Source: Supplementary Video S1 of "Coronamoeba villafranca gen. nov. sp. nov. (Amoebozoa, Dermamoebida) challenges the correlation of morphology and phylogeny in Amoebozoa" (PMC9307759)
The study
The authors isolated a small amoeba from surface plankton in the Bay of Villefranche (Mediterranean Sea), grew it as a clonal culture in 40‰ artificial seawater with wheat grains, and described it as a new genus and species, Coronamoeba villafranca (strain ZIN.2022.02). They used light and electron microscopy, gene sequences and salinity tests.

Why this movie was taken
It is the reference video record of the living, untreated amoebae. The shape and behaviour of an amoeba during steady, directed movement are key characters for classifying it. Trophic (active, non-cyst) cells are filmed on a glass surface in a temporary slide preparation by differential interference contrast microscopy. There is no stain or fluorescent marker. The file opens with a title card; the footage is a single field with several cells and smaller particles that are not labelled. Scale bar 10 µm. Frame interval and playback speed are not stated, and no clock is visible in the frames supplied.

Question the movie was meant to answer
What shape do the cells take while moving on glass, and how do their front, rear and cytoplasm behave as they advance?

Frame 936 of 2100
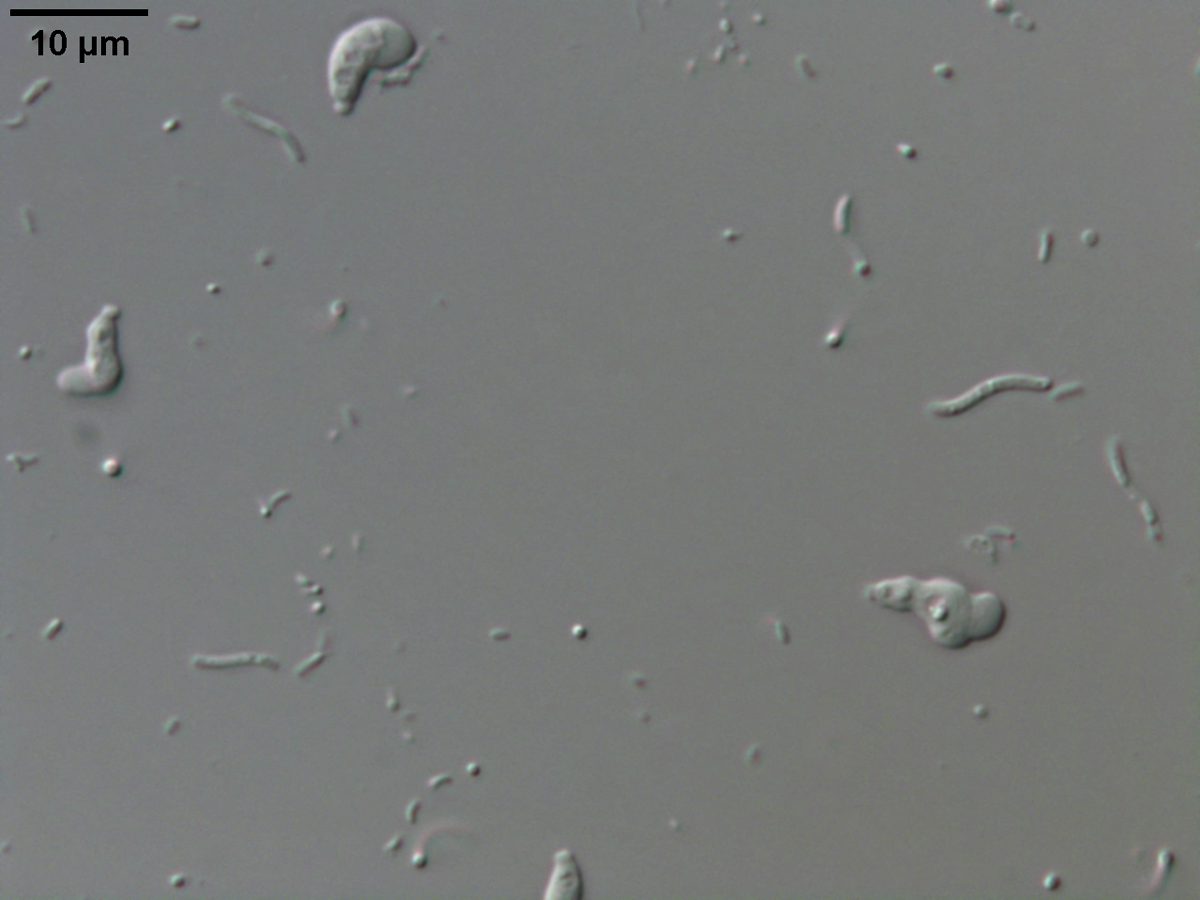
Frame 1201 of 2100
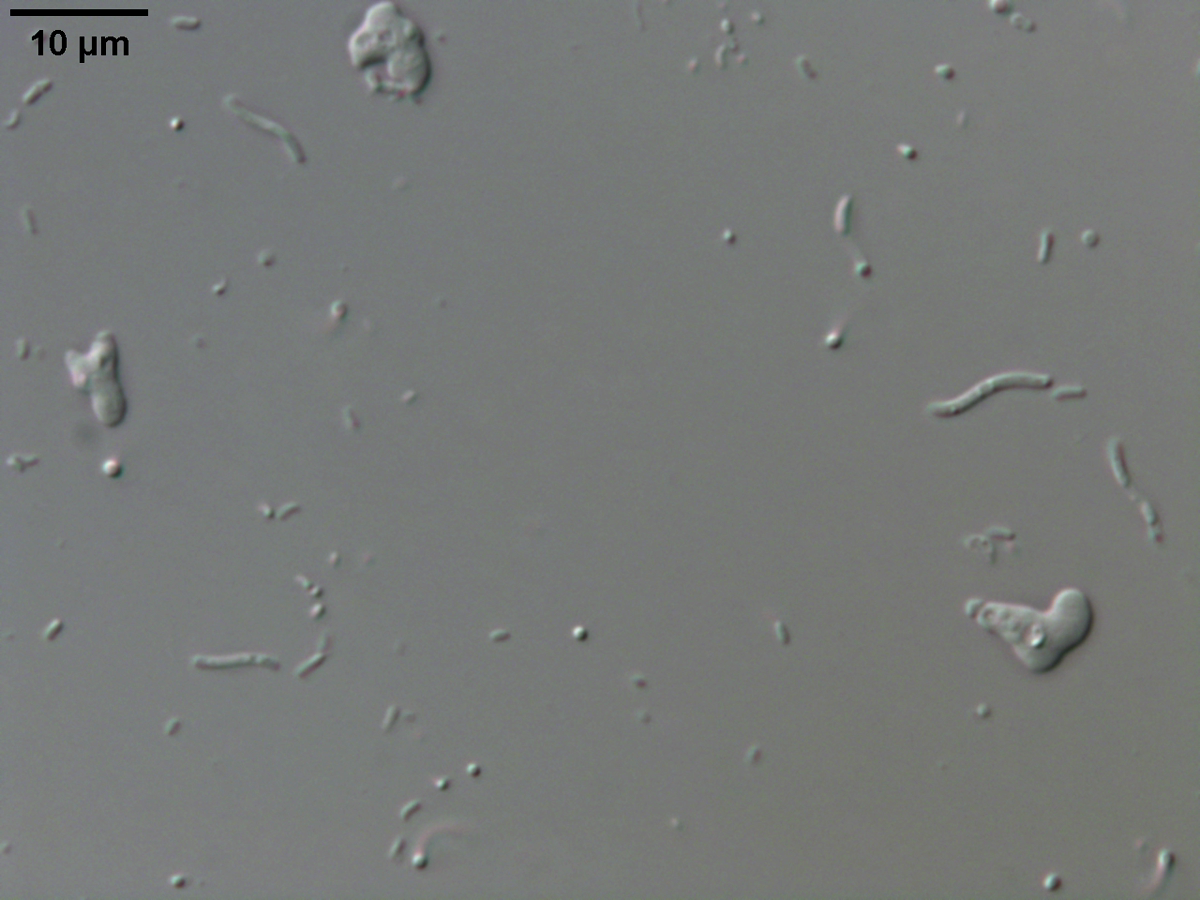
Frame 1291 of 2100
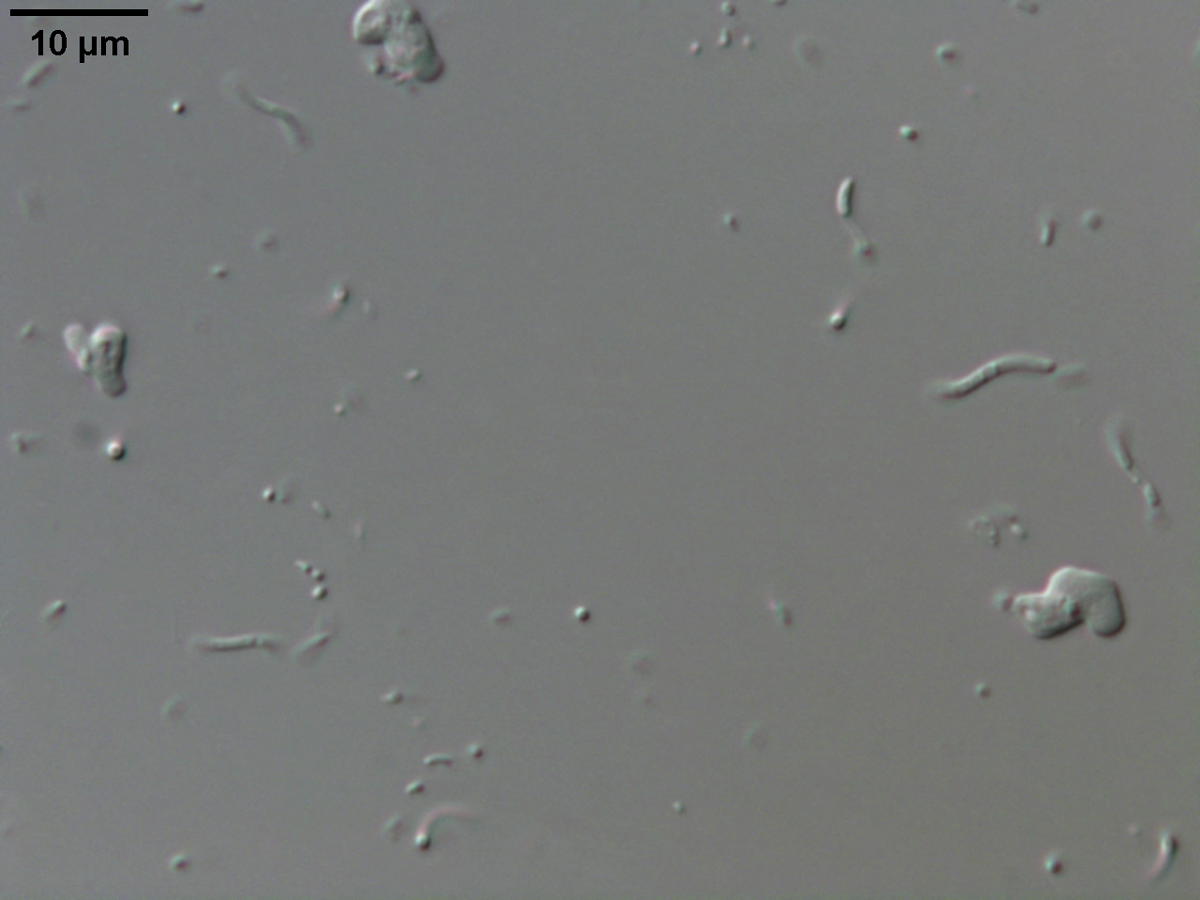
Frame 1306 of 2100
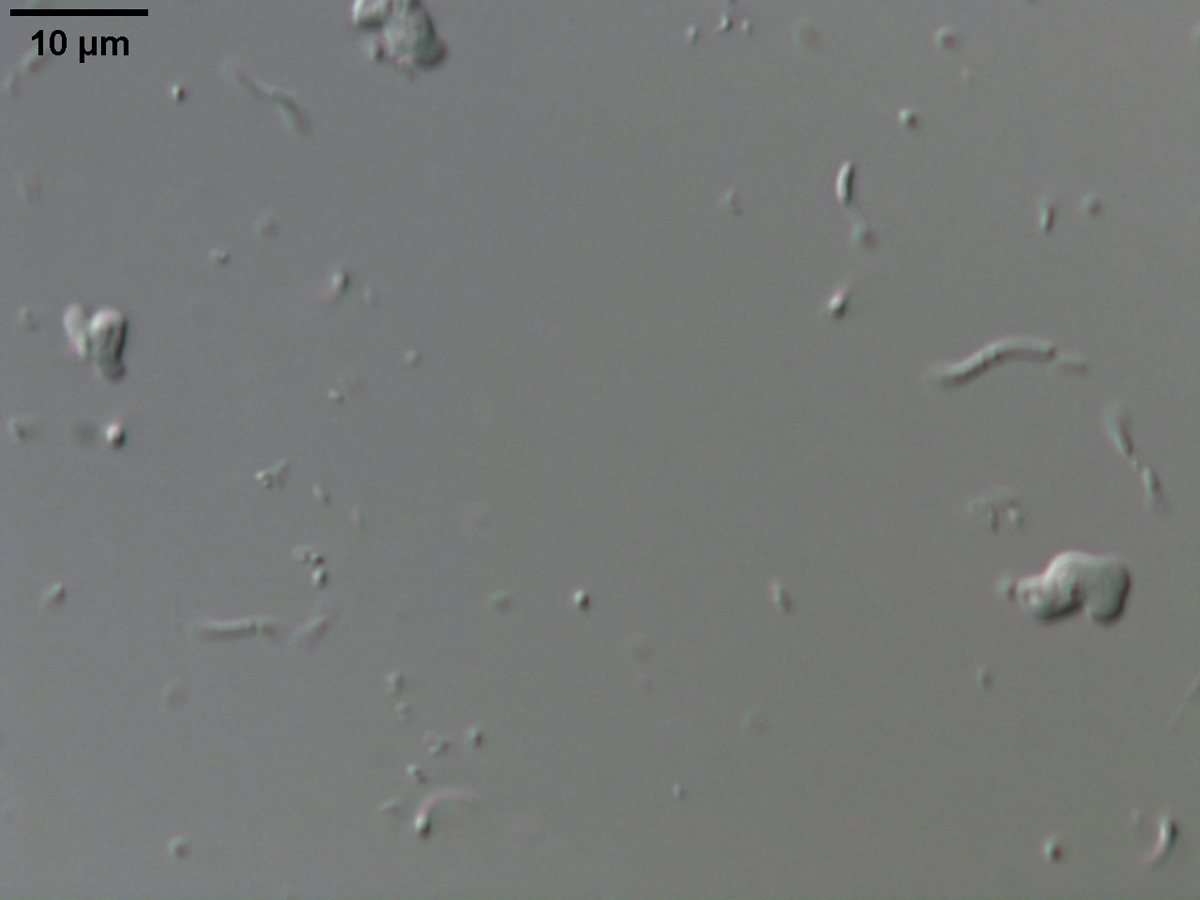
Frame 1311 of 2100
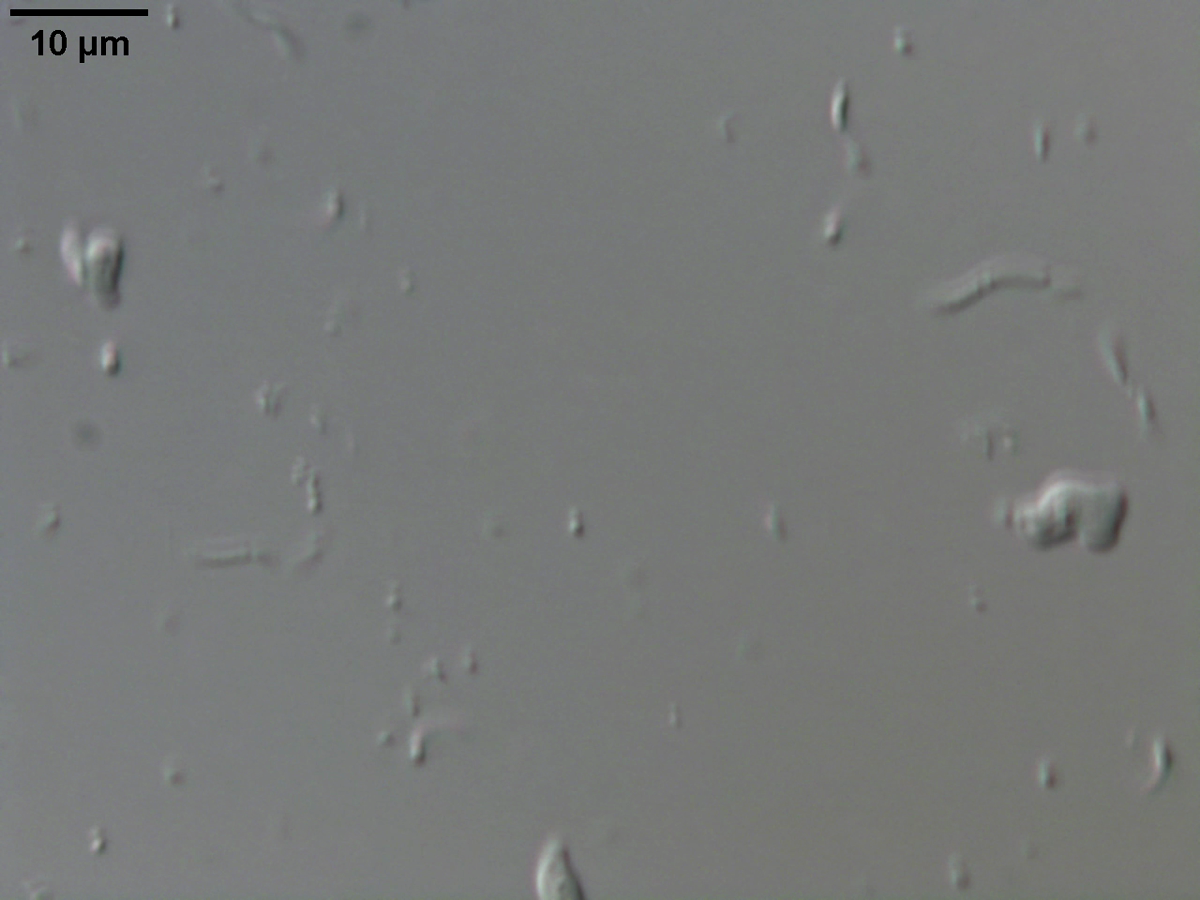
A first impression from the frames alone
A straight-moving cell curls into a cup around a bacterial cluster and stays there. The cell travels straight until its front reaches the cluster, bends over it (839-936), divides its front (1018-1078), then remains hooked over the bacteria through 1291. It stops making net progress, unlike the other large cells. It may be starting phagocytosis of a group, or its front may merely be caught on attached bacteria. Uptake is not resolved before stage motion removes the cell.

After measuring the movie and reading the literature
Amoeba turns around a clump of bacteria
One small sea amoeba bent around a clump of bacteria it met, forked its front and nudged the clump along, but other cells in the same film bend and fork with no clump, and no bacterium is seen going inside before the camera moves away.

The test that matters most could not be run: the stage moves the cell out of view before any outcome, so whether it feeds is unknown. There is one encounter with a clump, in one cell.

That encounter is real. The upper cell moves straight for about 280 frames, reaches the rods at about frames 681-761, and its measured bend rises from a median of 7 to 26 degrees, confirmed in a second run. A second lobe grows upward from about 945. Net movement slows from 2.1 to 0.8 micrometres per 100 frames, though the image edge clips the top lobe late on. Drift is about a pixel. The bend measure reads a true right angle as 41 degrees and fails on forked shapes, so the numbers are conservative.

It is not a static cup. The granular cytoplasm pours into the lower-right lobe, the old tail vanishes and a clear front passes the clump by 1253-1285. The clump shifts about 0.6 micrometres with the front by 1101. Rods stay outlined outside through at least 1197; none is seen to enter, but one focal plane cannot exclude uptake beneath.

Three of the four other cells bend or fork with no clump touching them. The left cell does so in 11 of 29 usable frames with nothing at its front, and it also slows. The right cell bends up to 52 degrees on clear glass. The lower-right cell does so in 10 of 20 frames, near particles. The bottom cell is the exception (0 of 7 usable frames).

Against a purely routine turn, the front changed direction in 3 of 3 followed contacts: the clump, a rod and a round particle. Contact may therefore steer the cell. Against feeding, the rod and the particle, the two contacts followed to the end, were left outside. The rod ended about 0.3 micrometres from where it began. The right cell passed two other clumps without touching or circling them.

The source paper already says that the new leading edge often bulges in a new direction, and shows bent and forked cells in Figures 1 and 2. It mentions bacteria in food vacuoles. This encounter itself is not described in what I read.

My reading: routine turning beside a loose clump, 55%; steering by contact, 30%; start of feeding, 15%. Bend, fork and displaced clump are seen; the cause is untested. The finding is ordinary.

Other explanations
(a) Contact deflection or steering by an obstacle, about 30%. For: 3 of 3 followed head-on contacts coincide with a change of front direction: cluster, rod at 1501-1601, round particle at 1481-1561. Against: in the rod and particle cases the front went away or aside, only the cluster case bent toward and around; bends also occur without contact. 'Caught' in particular is disfavoured: the clump yields and the front passes it.
(b) Beginning of phagocytosis of a group, about 15%. For: the species has food vacuoles with bacteria; the bend is toward the rods; some rods are overlapped by cell after 1221. Against: no rod is seen to enter; rods stay outlined through 1197-1285; no closed rim resolved; in 2 of 2 contacts followed to the end (rod, round particle) the object was left outside. Single-plane DIC cannot exclude uptake under the cell, and the outcome is not filmed.
(c) Attraction from a distance: not supported. The right cell passed two other clumps at a gap of roughly 1.5-2.5 um (read by eye) without turning around them; it did not touch them, so this does not test contact.
(d) Artefact: rejected for the bend (drift about 1 px); edge clipping affects late speed.

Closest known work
Nearest: PMC9307759 (opened, source paper): same species and video; turning by new bulges and bacteria in food vacuoles are reported. Left as new: only the single encounter with a clump and its displacement.
PMC7416115 (opened, passages): Dictyostelium cups engulf differently shaped bacteria and uptake is measured; here no uptake is seen.
PMC10562373 (opened, passages): Entamoeba degrades biofilms too large to phagocytose; different organism, no degradation seen here.
PMC7763514 (opened, passages): Acanthamoeba with marine biofilm bacteria, uptake by confocal; no turning behaviour in the passages read.
PMC11067954 (abstract opening only, not opened): amoeba trajectories under stimuli.

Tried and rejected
Tracking runs 14 and 20 returned no output; run 9 merged cell and rods (area up to about 50 um2). Run 32 lost the upper cell after 1 frame and the right cell after 7; rerun in 35 kept the upper cell in 23 of 31 but the right cell in only 7 of 31, the late top-right cell in 5 of 20 and the lower cell in 7 of 20, so no frequency of bending is claimed for those. Some right-cell masks in 27 are half-cells (11-22 um2) and are not used; the '40-60 deg' range in my first draft included them and is withdrawn. Cluster template after 1141 (scores 0.60-0.74) and rod match at 1681 (jump of 28, 23 px) rejected as false matches. Searched for the upper cell after the stage move: it leaves the top edge and is not seen again.

